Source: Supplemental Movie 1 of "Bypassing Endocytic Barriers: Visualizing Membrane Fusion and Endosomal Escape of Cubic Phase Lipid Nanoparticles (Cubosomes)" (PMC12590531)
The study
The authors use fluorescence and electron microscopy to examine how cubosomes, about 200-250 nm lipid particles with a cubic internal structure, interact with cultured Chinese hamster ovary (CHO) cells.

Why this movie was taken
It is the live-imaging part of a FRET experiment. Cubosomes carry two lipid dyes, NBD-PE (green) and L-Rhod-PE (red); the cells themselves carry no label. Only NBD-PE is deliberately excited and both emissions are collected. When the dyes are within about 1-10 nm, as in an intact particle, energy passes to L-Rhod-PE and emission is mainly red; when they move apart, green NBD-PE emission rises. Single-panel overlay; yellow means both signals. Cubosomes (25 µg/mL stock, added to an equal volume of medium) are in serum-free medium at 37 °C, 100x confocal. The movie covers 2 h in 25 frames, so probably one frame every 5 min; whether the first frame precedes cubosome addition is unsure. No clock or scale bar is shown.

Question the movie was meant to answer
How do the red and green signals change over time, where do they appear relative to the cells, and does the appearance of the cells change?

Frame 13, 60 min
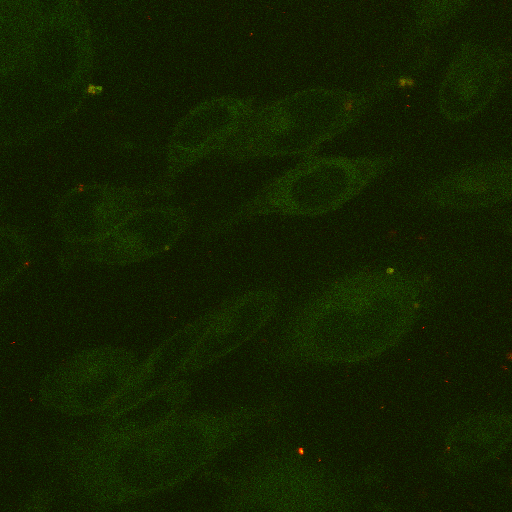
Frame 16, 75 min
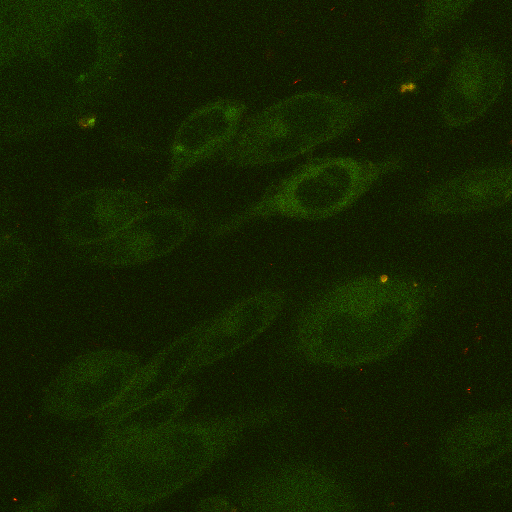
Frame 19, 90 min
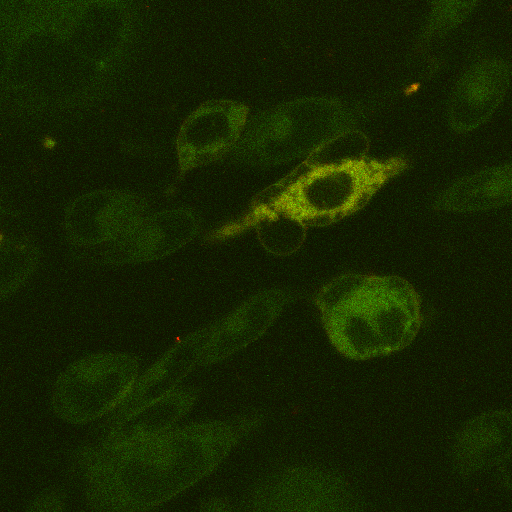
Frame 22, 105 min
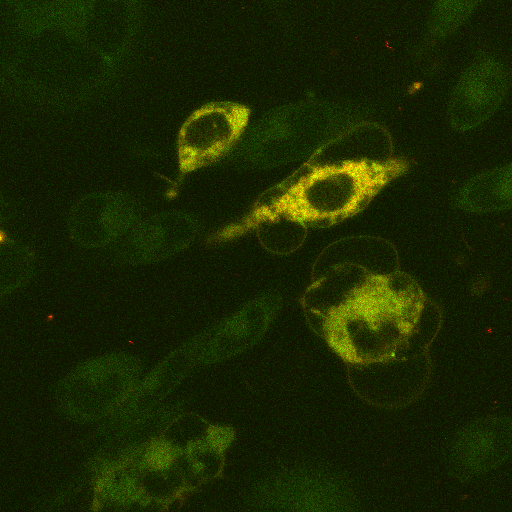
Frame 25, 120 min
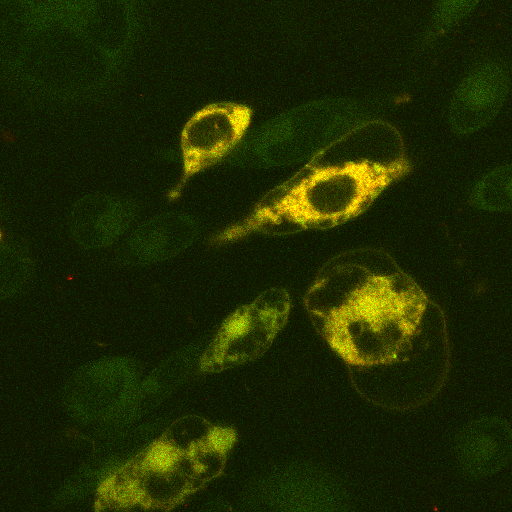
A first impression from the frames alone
Cells contract or vacuolate before dense L-Rhod-PE reaches their interior. Seen: the oval cell is rounded and contracted by 85-90 min while its interior is still NBD-PE-dominated, with L-Rhod-PE only at the rim; the lower-left cell is contracted at 100 min with little L-Rhod-PE and mixed by 105 min; the elongated cell has a lifted rim and clear spaces at 110 min while still dim. Established: a permeable plasma membrane exposes ER and other internal membranes. Inference: membrane failure is a switch that lets cubosome lipid in. Bulk staining then follows injury, and two-colour filling is not ordinary uptake.

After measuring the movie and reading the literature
Cell injury comes close to two-colour lipid filling
In this film, five cells change from faint green to bright yellow within about 5-10 minutes of shrinking, blebbing or forming clear spaces; injury clearly comes first in only two of them, so the bright staining may be a result of injury but this is not proved.

No permeability marker was used in this experiment, so the key step proposed by the first reader, membrane failure, is untested. What can be measured is timing.

For about 75 minutes the cells slowly gain green NBD-PE around the nucleus, with red emission at about a third of green, possibly mostly spill-over. Then five cells, one after another, change state. Their red-to-green ratio passes 0.5 and reaches about 0.9-1.25, while five measured neighbours stay at 0.29-0.40.

Injury clearly leads in two of five. The large oval cell has rounded by 85 minutes (8792 to 7392 pixels) with green total and ratio unchanged; its rim is redder (0.43) than its interior (0.33), which follows over two frames. The lower-left cell contracts at 100 minutes with the ratio at 0.36, then reaches 0.58, although its total green in a fixed box rises 20% at that step. In the elongated cell, clear spaces and the ratio jump appear in the same frame. In the spindle and small upper cells the large rise coincides with blebbing or retraction, but a small ratio excess is detectable one frame earlier. The blanket 'before' is therefore wrong; 'with or shortly before dense filling' is fair.

A failing plasma membrane that opens internal membranes to outside lipid remains the best single reading, at about even odds. It explains the later gain of both colours, perinuclear stain and dark nuclei. Two rivals stay open. Red depends on how close the dyes are, so crowding could reveal L-Rhod-PE already inside, which the supplement describes at two hours; the ratio roughly doubles at matched brightness, which argues against this alone. And the authors' view that lipid saturation kills the cells has some support: among the five, more heavily loaded cells switched earlier (Spearman -0.90, p = 0.04), though load predicted weakly which of ten cells switched (p = 0.21 and 0.11), and one switched at 29 while another reached 38.8 intact. Light damage is uncontrolled.

The paper mentions the rise and the deaths, gives no per-cell order, and plots only the first hour. Its Figure S5 could not be displayed. Membrane dye flooding damaged cells is known after oxidised LDL and detergent. What is left as new is the timing in five cells of one movie, and a caution that late bright cells may be injured cells, not efficient fusion.

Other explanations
1. Density-dependent FRET as main cause (about 20%; likely contributes). For: the S5 text reports both dyes across cells at 2 h under added 561 nm light; R/G climbs with G after the switch; A and B rise slightly before obvious shape change. Against: at matched G the ratio roughly doubles in 5-10 min, and summed G later rises about two- to threefold.

2. Authors' order, in which membrane saturation by lipid kills the cell (about 20%; also compatible with membrane failure as its last step). For: among responders, higher load at frame 16 goes with earlier switching (Spearman -0.90, p = 0.04, n = 5); the three most loaded cells of ten at frame 16 were the first three to switch; last pre-switch load exceeds the non-responder maximum in 76% of pairs. Against: overall prediction is weak (AUC 0.68, p = 0.21 at frame 16; 0.76, p = 0.11 at switch), and E switched at G about 29 while I reached 38.8 unswitched. Thickness and focal plane confound both sides.

3. Light-induced injury from repeated 488 nm exposure (about 10%, alone or as trigger). No cubosome-free illuminated time-lapse exists. Unswitched neighbours under the same light argue only weakly against it, because dye load differs.

4. Drift, gain, focus or splice artefact (below 3%): stable background, staggered onsets, flat non-responders.

5. Ordinary endocytosis (below 5%): predicts puncta, not diffuse perinuclear filling.

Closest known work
PMC12590531 (source, opened): same cells and movie; reports saturation then death. Not reported: the per-cell order of shape change and two-colour filling.

PMC4302650 (nearest, passages opened): oxidised LDL, a lipid particle, damages stem-cell membranes, with FM1-43 entry and LDH release. Same: lipid insult followed by membrane dye in damaged cells. Differs: separate dye, no shape order.

PMC7902632 (passages opened): Triton X-100 damages keratinocyte membranes and FM1-43 enters and intercalates into organelle membranes, with propidium iodide influx. Same principle; differs in detergent and added dye.

PMC7432481 (abstract in search only): FM1-43 accumulation after laser wounding.

PMC6669649 (word search only, no match): cationic liposome fusion.

Strachan 2020, cited by the source for cubosome toxicity, was not read.

Left as new: the timing in five cells of one movie, with the particle's own lipids as the stain.

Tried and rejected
The claim that switching does not depend on green load: tested in a check and dropped, because load tracks the order among responders although it predicts who switches only weakly.
The claim that red never precedes shape: dropped, because a sensitive onset test finds small excess one frame earlier in A and B.
Conserved green in D at contraction: not upheld by the mask-free box.
Windows for F and G overlapped neighbours' rims and gave false rises; tighter windows removed them.
Kymograph edges were contaminated by neighbours. Masks for A and B were unfit for area.
Slow area loss also occurs in non-responders (H 5680 to 3528 px), so only abrupt rounding, retraction, rim lifting or blebbing counted.
Puncta counts do not explain timing.
Searches found no paper ordering cubosome lipid entry against membrane failure; open-access literature only.

